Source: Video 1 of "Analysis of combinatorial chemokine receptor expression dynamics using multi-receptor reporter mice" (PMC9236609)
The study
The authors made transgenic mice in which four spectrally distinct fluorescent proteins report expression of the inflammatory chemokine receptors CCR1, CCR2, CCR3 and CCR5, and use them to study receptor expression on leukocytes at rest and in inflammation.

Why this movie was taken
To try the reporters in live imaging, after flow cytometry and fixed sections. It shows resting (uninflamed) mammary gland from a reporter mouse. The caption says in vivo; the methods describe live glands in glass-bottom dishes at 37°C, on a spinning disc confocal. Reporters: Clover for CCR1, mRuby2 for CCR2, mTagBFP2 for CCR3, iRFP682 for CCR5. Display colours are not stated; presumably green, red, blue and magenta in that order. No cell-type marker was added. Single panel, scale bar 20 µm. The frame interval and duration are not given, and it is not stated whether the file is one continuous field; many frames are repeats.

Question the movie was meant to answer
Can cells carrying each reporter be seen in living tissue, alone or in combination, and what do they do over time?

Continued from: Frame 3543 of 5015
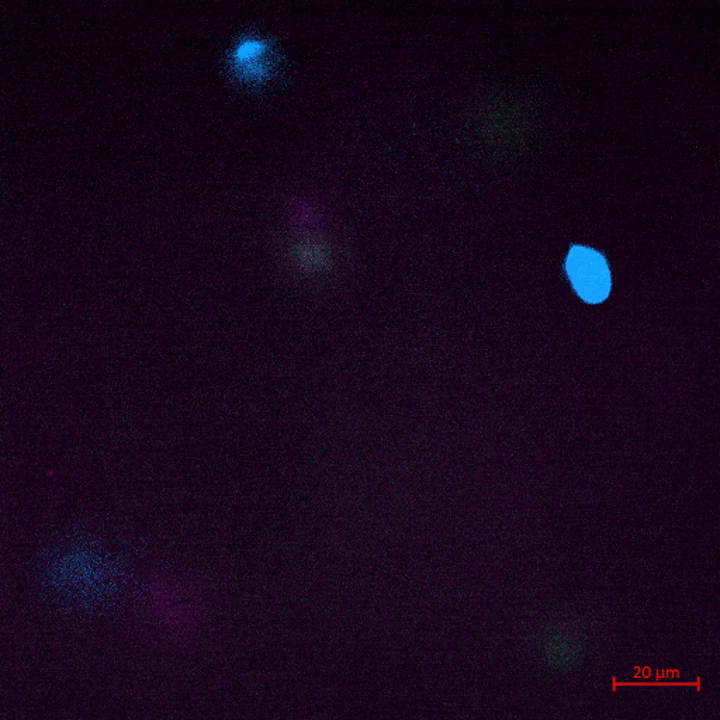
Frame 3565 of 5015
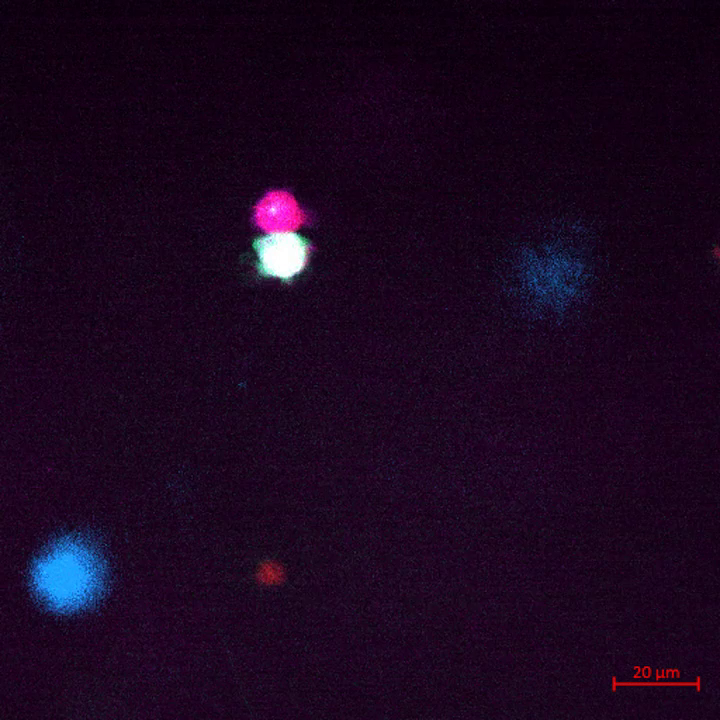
A CCR1-reporter leukocyte probably crawls about 20 µm here while the other CCR1-positive cells stay nearly in place. At a moment with only CCR1 signal, the multi-reporter cell has not moved and a second faint CCR1 cell has shifted by about 5 µm. The third lies on the side toward the field edge, so drift cannot explain its step. All three are out of focus, so identity is inferred.

The multi-reporter cell's presence in that CCR1-only view supports true CCR1 expression, though autofluorescence is not excluded. The sharp oval CCR3-reporter cell gives no visible CCR1 signal there, suggesting CCR3 without detectable CCR1 rather than general autofluorescence.

The touching pair's sudden brightness and roughly 7 µm jump probably mark another replay restart, not regrowth. Now in focus, the multi-reporter cell has short CCR1-rich projections around a round body, while its CCR5-reporter partner is mostly smooth. A faint CCR2-positive profile, about 7 µm wide, is probably part of a cell lying mostly in another plane.

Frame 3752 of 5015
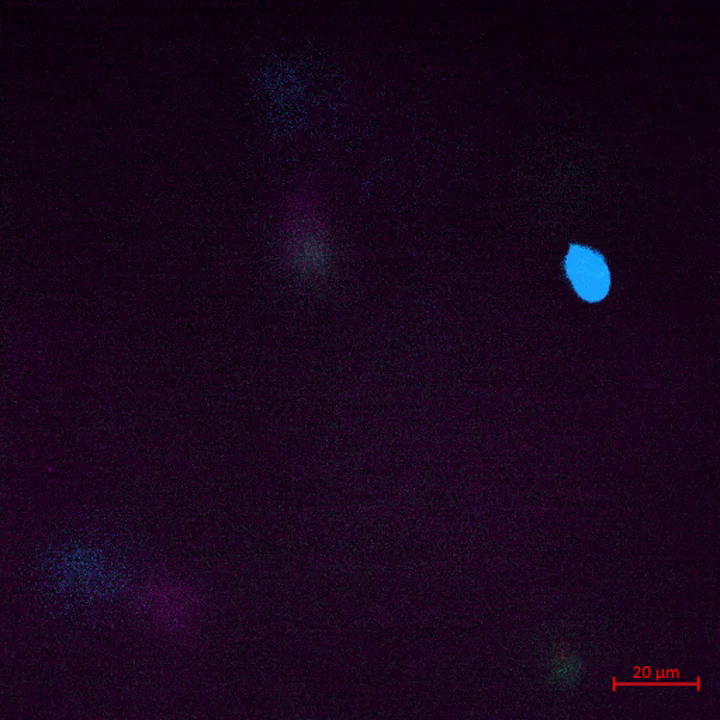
CCR3-reporter cells again split into residents and roamers. The resident oval cell sharpens in place, then narrows to a point at one end while in focus. Because focus drifts steadily through it, this is more likely a different slice of a fixed shape than a new protrusion. The roaming CCR3 positions, about 29 µm forward, then 22 µm back, then beside the touching pair, fit two cells that turn often, each moving about 15–20 µm per time point. One passes the pair: it stands about 10 µm away, then overlaps both cells, then lies beyond them. All are blurred by then, so this view alone does not prove contact.

The pair keeps probing. The multi-reporter cell's CCR1-rich stubs give way to a pointed process on one flank, while the smooth CCR5-reporter cell sprouts short spikes and turns angular. Contact persists until both fade. They drift about 7 µm together with the oval cell, so focus and tissue drift explain the fading.

The faint CCR2 profile becomes two pieces about 8 µm apart, perhaps processes of an out-of-plane cell. The events match earlier runs at the same moments, so this is probably another depth of one recording.

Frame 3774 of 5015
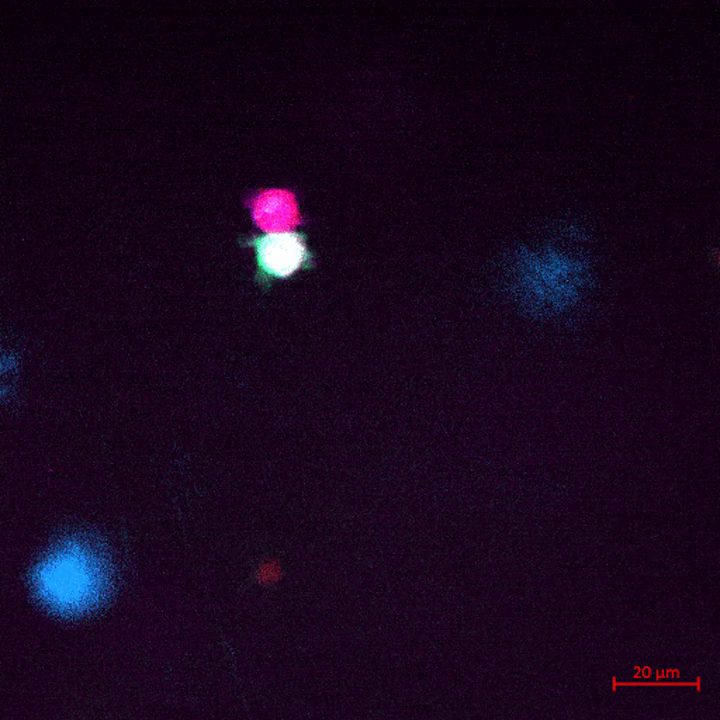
A CCR1-reporter leukocyte probably advances about 10 µm here. At the CCR1-only moment, its blur lies beyond a faint CCR2 signal, which was already offset that way, while the multi-reporter cell stays in place. This again suits a moving co-expressing cell. Another CCR1 blur lies about 36 µm from the nearest earlier haze, too far and too faint to link confidently.

The touching pair's sudden sharpness and 7 µm jump mark another restart. The multi-reporter cell now bears CCR1-rich processes on several faces, as a probing phagocyte would, but I cannot claim they have just grown.

The restarts show the same time-lapse at successive depths: over recent ones, the round CCR2-reporter cell has shrunk to a faint profile about 6 µm wide, as if sliced nearer its edge, while the pair recurs. Edges compared across a restart could therefore be different slices of one cell. The CCR2 cell's hook and lost bud changed within a single run, over one or two time points, so they remain good evidence of probing.

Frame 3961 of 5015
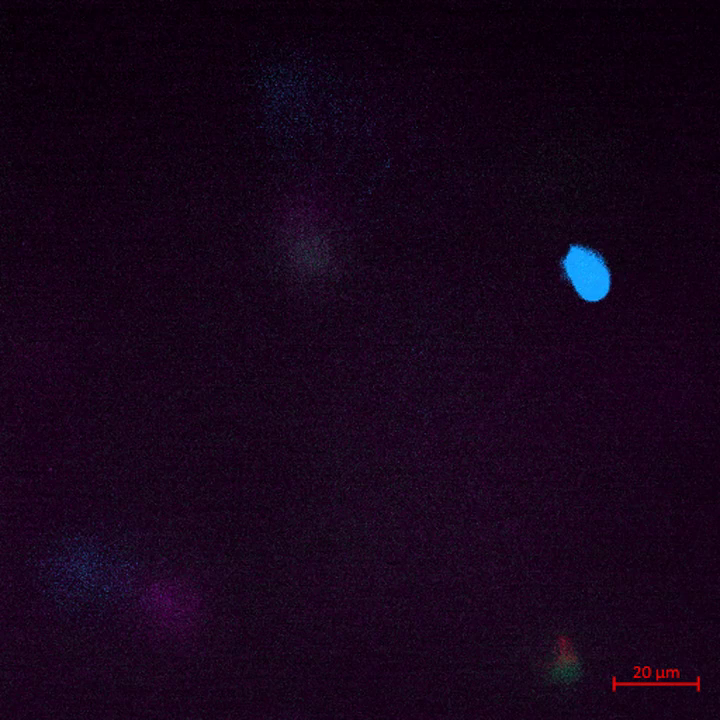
The oval CCR3-reporter cell stays put, and its changing outline is probably a changing slice. Already sharp and blunt, it shows a small corner at one end, then narrows toward that point, but the same taper comes earlier in this run than in the previous one. Real reshaping would keep its time; a fixed shape crossed by drifting focus would shift like this. It and the touching pair shift together by about 7–8 µm, so tissue drift explains most of its displacement.

The other CCR3 sightings fit two roaming cells that turn often, moving about 15–20 µm per time point. One crosses the pair, overlapping both blurred cells before reappearing beyond them, so contact is possible but not resolved here.

The multi-reporter cell loses its processes on several faces, then shows a 2–3 µm CCR1-positive knob beside its body, perhaps a process tip joined out of plane. Its CCR5-reporter partner becomes lobed. Both dim with contact kept as another CCR5 signal emerges, so focus moves and could hide thin processes. A faint CCR1/CCR2 pair can be followed from the field edge over the last few time points, a slow-moving co-expressing cell.

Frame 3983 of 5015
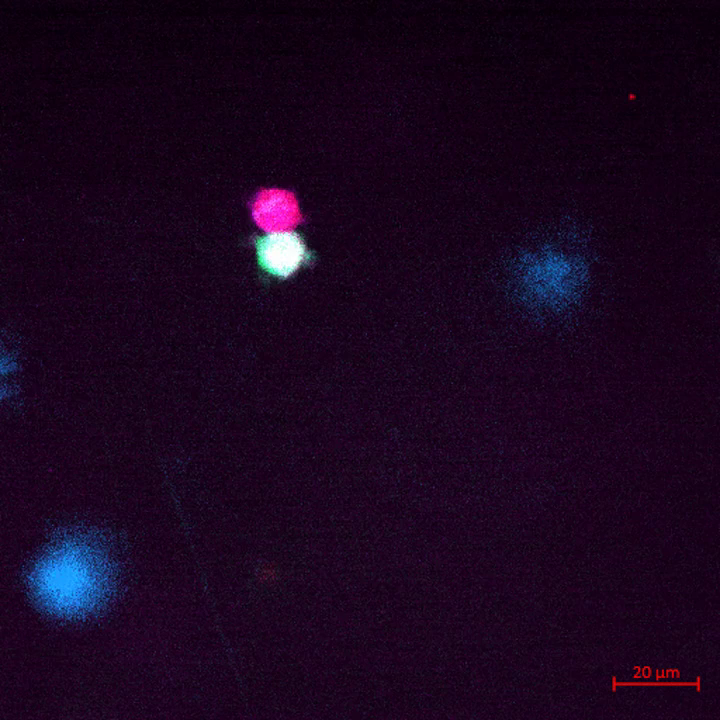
A CCR1/CCR2-reporter leukocyte probably crawls about 4–6 µm before the restart. Its CCR2 signal already lay ahead of its CCR1 signal, and both then advance in that direction while the oval CCR3-reporter cell barely moves. This short, directed step is good evidence for one moving co-expressing cell exposed for CCR1 and then CCR2, though two cells travelling together remain possible. A CCR3 cell sharpens about 11 µm from an earlier haze, in line with the path of the roaming cell that passed the pair. The oval CCR3 cell keeps its taper.

The touching pair's sudden sharpness and 8 µm jump mark another restart, so their smoother outlines and short CCR1-rich stubs are not newly formed. The round CCR2 cell is now only a faint spot about 3 µm wide, and a thin line over 50 µm long appears in the CCR3 channel, probably an autofluorescent matrix fibre. Both strengthen the idea that each pass samples a different depth of the same tissue.

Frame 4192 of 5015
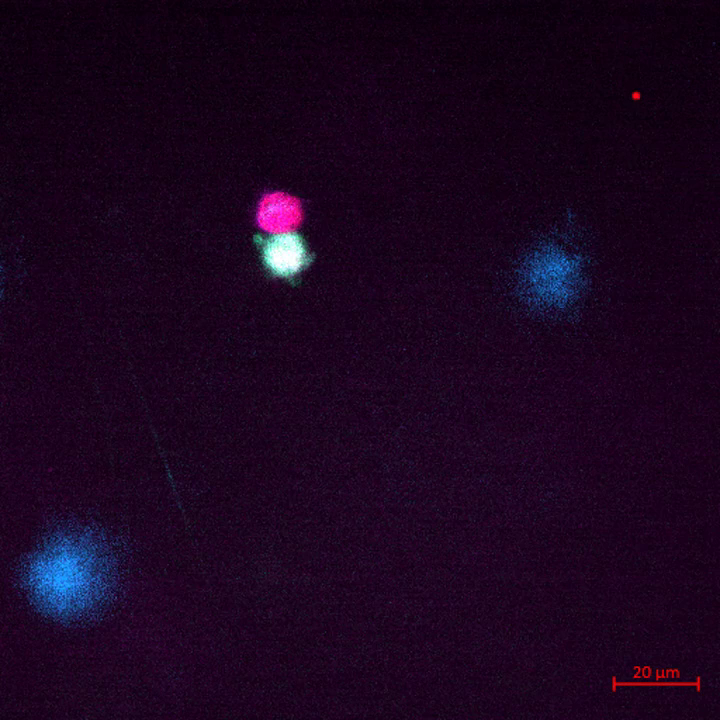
Two CCR1/CCR2-reporter leukocytes roam here, and each keeps the same order of signals. In the first, a lobed CCR2 profile touches a hollow CCR1 profile about 9 µm behind it; at the next time point the CCR1 signal lies about 14 µm farther on, past the CCR2 side, and its haze keeps climbing away along the field margin. So the offset again points along its travel. The similar, mostly overlapping pair seen later about 35 µm away is a second cell near the opposite margin, with a smaller offset that suits its slower crawl. The consistent order supports one moving co-expressing cell in each case, exposed for CCR1 before CCR2.

The resident CCR3-reporter cell stays sharp as its smooth oval shows a corner, then a small knob. These features come earlier in each new run, so the focal slice is probably moving through a fixed shape. The CCR5-reporter cell looks star-shaped while dimming, likewise earlier than before, so this is probably a slice through its spiky face. The roaming CCR3 cell's haze overlaps it, without proven contact.

After another restart, the round CCR2 cell is gone and the fibre's visible stretch has slid about 25 µm along its own line, as a tilted fibre would at a new depth.

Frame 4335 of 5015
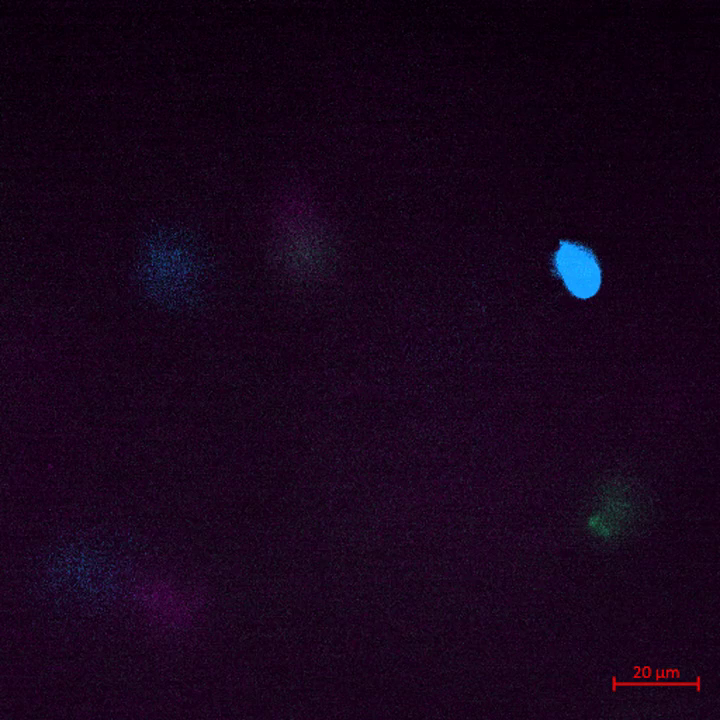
CCR3-reporter cells again divide into residents and roamers. The blurred roamers zigzag, but their positions join into two paths with steps of about 15–20 µm per time point, so two turning cells explain the sightings. One lies over the end of the fading fibre and could be using it as a guide, but its depth is uncertain. The other passes across the touching pair while all are out of focus. The resident sharpens into a smooth oval, then shows a corner and a small knob at one end. These come earlier in this run than in the last, so drifting focus slicing a fixed shape fits better than protrusion.

Before the touching pair dims, the multi-reporter cell's processes give way to an angular outline, and its CCR5-reporter partner becomes lobed. Probing or a shifting plane could do this. A 5–6 µm shared drift persists.

A blurred CCR1-reporter cell with one brighter edge shows no CCR2 signal here, but it probably does not express CCR1 alone. Shortly before, a small CCR2-positive tip with a trailing CCR1 haze lay about 20 µm back on its path. It is most likely a roaming CCR1/CCR2 cell whose CCR2 image missed the focal plane.

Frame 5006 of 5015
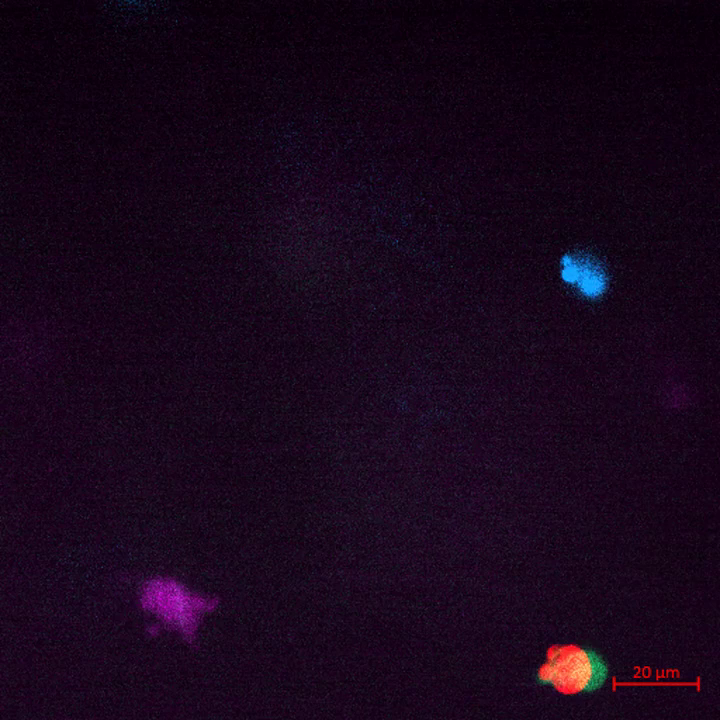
The gland ends this pass with its clearest co-expressing leukocyte. The CCR1 and CCR2 reporters overlap across most of one rounded body about 12 µm wide, and CCR1 also outlines the blunt lobes of the CCR2 profile. The shared contour supports a single cell. During this interval it moves in from the field edge in steps of about 4–6 µm, with its CCR2 signal leading, so the offset of roughly 4 µm fits a slow crawl between exposures. In other work, a small monocyte subset co-expresses CCR1 and CCR2 (PMC11215633), so this is a plausible identity, but nothing here marks it.

The resident CCR3-reporter cell stays put as its smooth oval shows a corner, then a knob, then breaks into sharp lobes within a dimmer haze. This sequence starts earlier with each new depth, so it is a moving focal slice through a lobed cell rather than protrusion.

The spiky, CCR5-only cell sharpens as the touching pair fades, so focus has moved rather than expression. The hazy CCR3 cell beside it stays anchored, while other CCR3 cells follow turning paths as roamers.

A similar final layout occurred one pass earlier, but the pair is now dimmer and the oval cell lobes sooner, so this is a new depth of the same moments.

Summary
The resting gland holds sparse leukocytes that differ in receptor-reporter expression and behaviour: some stay anchored and probe, others crawl. The file shows one time-lapse of about 35 time points, repeated about every 210 frames at roughly 24 successive depths. Focus also drifts by about nine depth steps during each run. Frame number is therefore not elapsed time, events recur across passes, and no speeds follow.

CCR1/CCR2 cells crawl (964–1036, 1801–1873): in the two best-tracked, CCR2 leads and CCR1 trails within about 25° of the path in 14 of 15 steps, whichever way they turn. CCR3-reporter cells include residents (3334, 5006) and two roamers with turning paths of about 16–18 µm per time point. One roamer presses against the touching pair (2017, 2440, 3070) and is past it one time point later. The CCR5/CCR2 cell and multi-reporter cell stay in contact and rework their processes (1959–4335), and the central CCR2 cell does likewise; these edge changes recur at the same moment at neighbouring depths, so they are real. The resident CCR3 cell's corner, knob and lobes instead shift in time with depth, so they are slices of a fixed shape. No lasting change in reporter expression is evident, because fading follows focus.

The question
Largely answered for detection, partly for behaviour. Assuming the presumed channel assignment, all four reporters are detectable in living tissue. Cells with mainly one reporter are clear for CCR2 (1959), CCR3 (3334) and CCR5 (5006). No cell is convincingly CCR1-only: the one near 4335 is probably a CCR1/CCR2 cell partly out of focus. Combinations are visible: CCR1 with CCR2 in crawling cells (5006), and CCR5 with CCR2 in the touching pair (3774). Its partner has signal in every channel, which could be co-expression, spillover or autofluorescence. Anchored probing and crawling are both well supported. Without cell-type markers, a frame interval or known depths, the movie cannot establish cell identity, speed or surface receptor.

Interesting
1. A crawling CCR3 cell meets a stable pair of differently marked cells (2017, 3070). The bodies come within 1 µm, the pair keeps contact and does not follow. It could be sampling, signalling, or a shared path. Proximity is fairly certain, function is not. Test with eosinophil, macrophage and dendritic-cell markers, a membrane dye, calcium imaging, and comparison with chance contact frequency.

2. CCR1 reporter fills the multi-reporter cell's processes, which change from one time point to the next, while its body is positive in all channels (3774). This could be a CCR1-expressing phagocyte with autofluorescent granules. I am moderately sure of CCR1, unsure of the rest. Test with spectral imaging, single-reporter mice and reporter-negative controls.

3. CCR1/CCR2 cells show offset channels while the stationary multi-reporter cell shows almost none (about 0.3 µm). The offset follows travel, so it probably records movement between exposures: about 14 µm per time point in one cell, 4–6 µm in another (5006). Crawling and co-expression are well supported; identity is a guess. A CCR1/CCR2 monocyte subset is known from other work (PMC11215633). Test with simultaneous channel exposure, timed 3D tracking, Ly6C and Siglec-F labelling, and receptor antagonists.

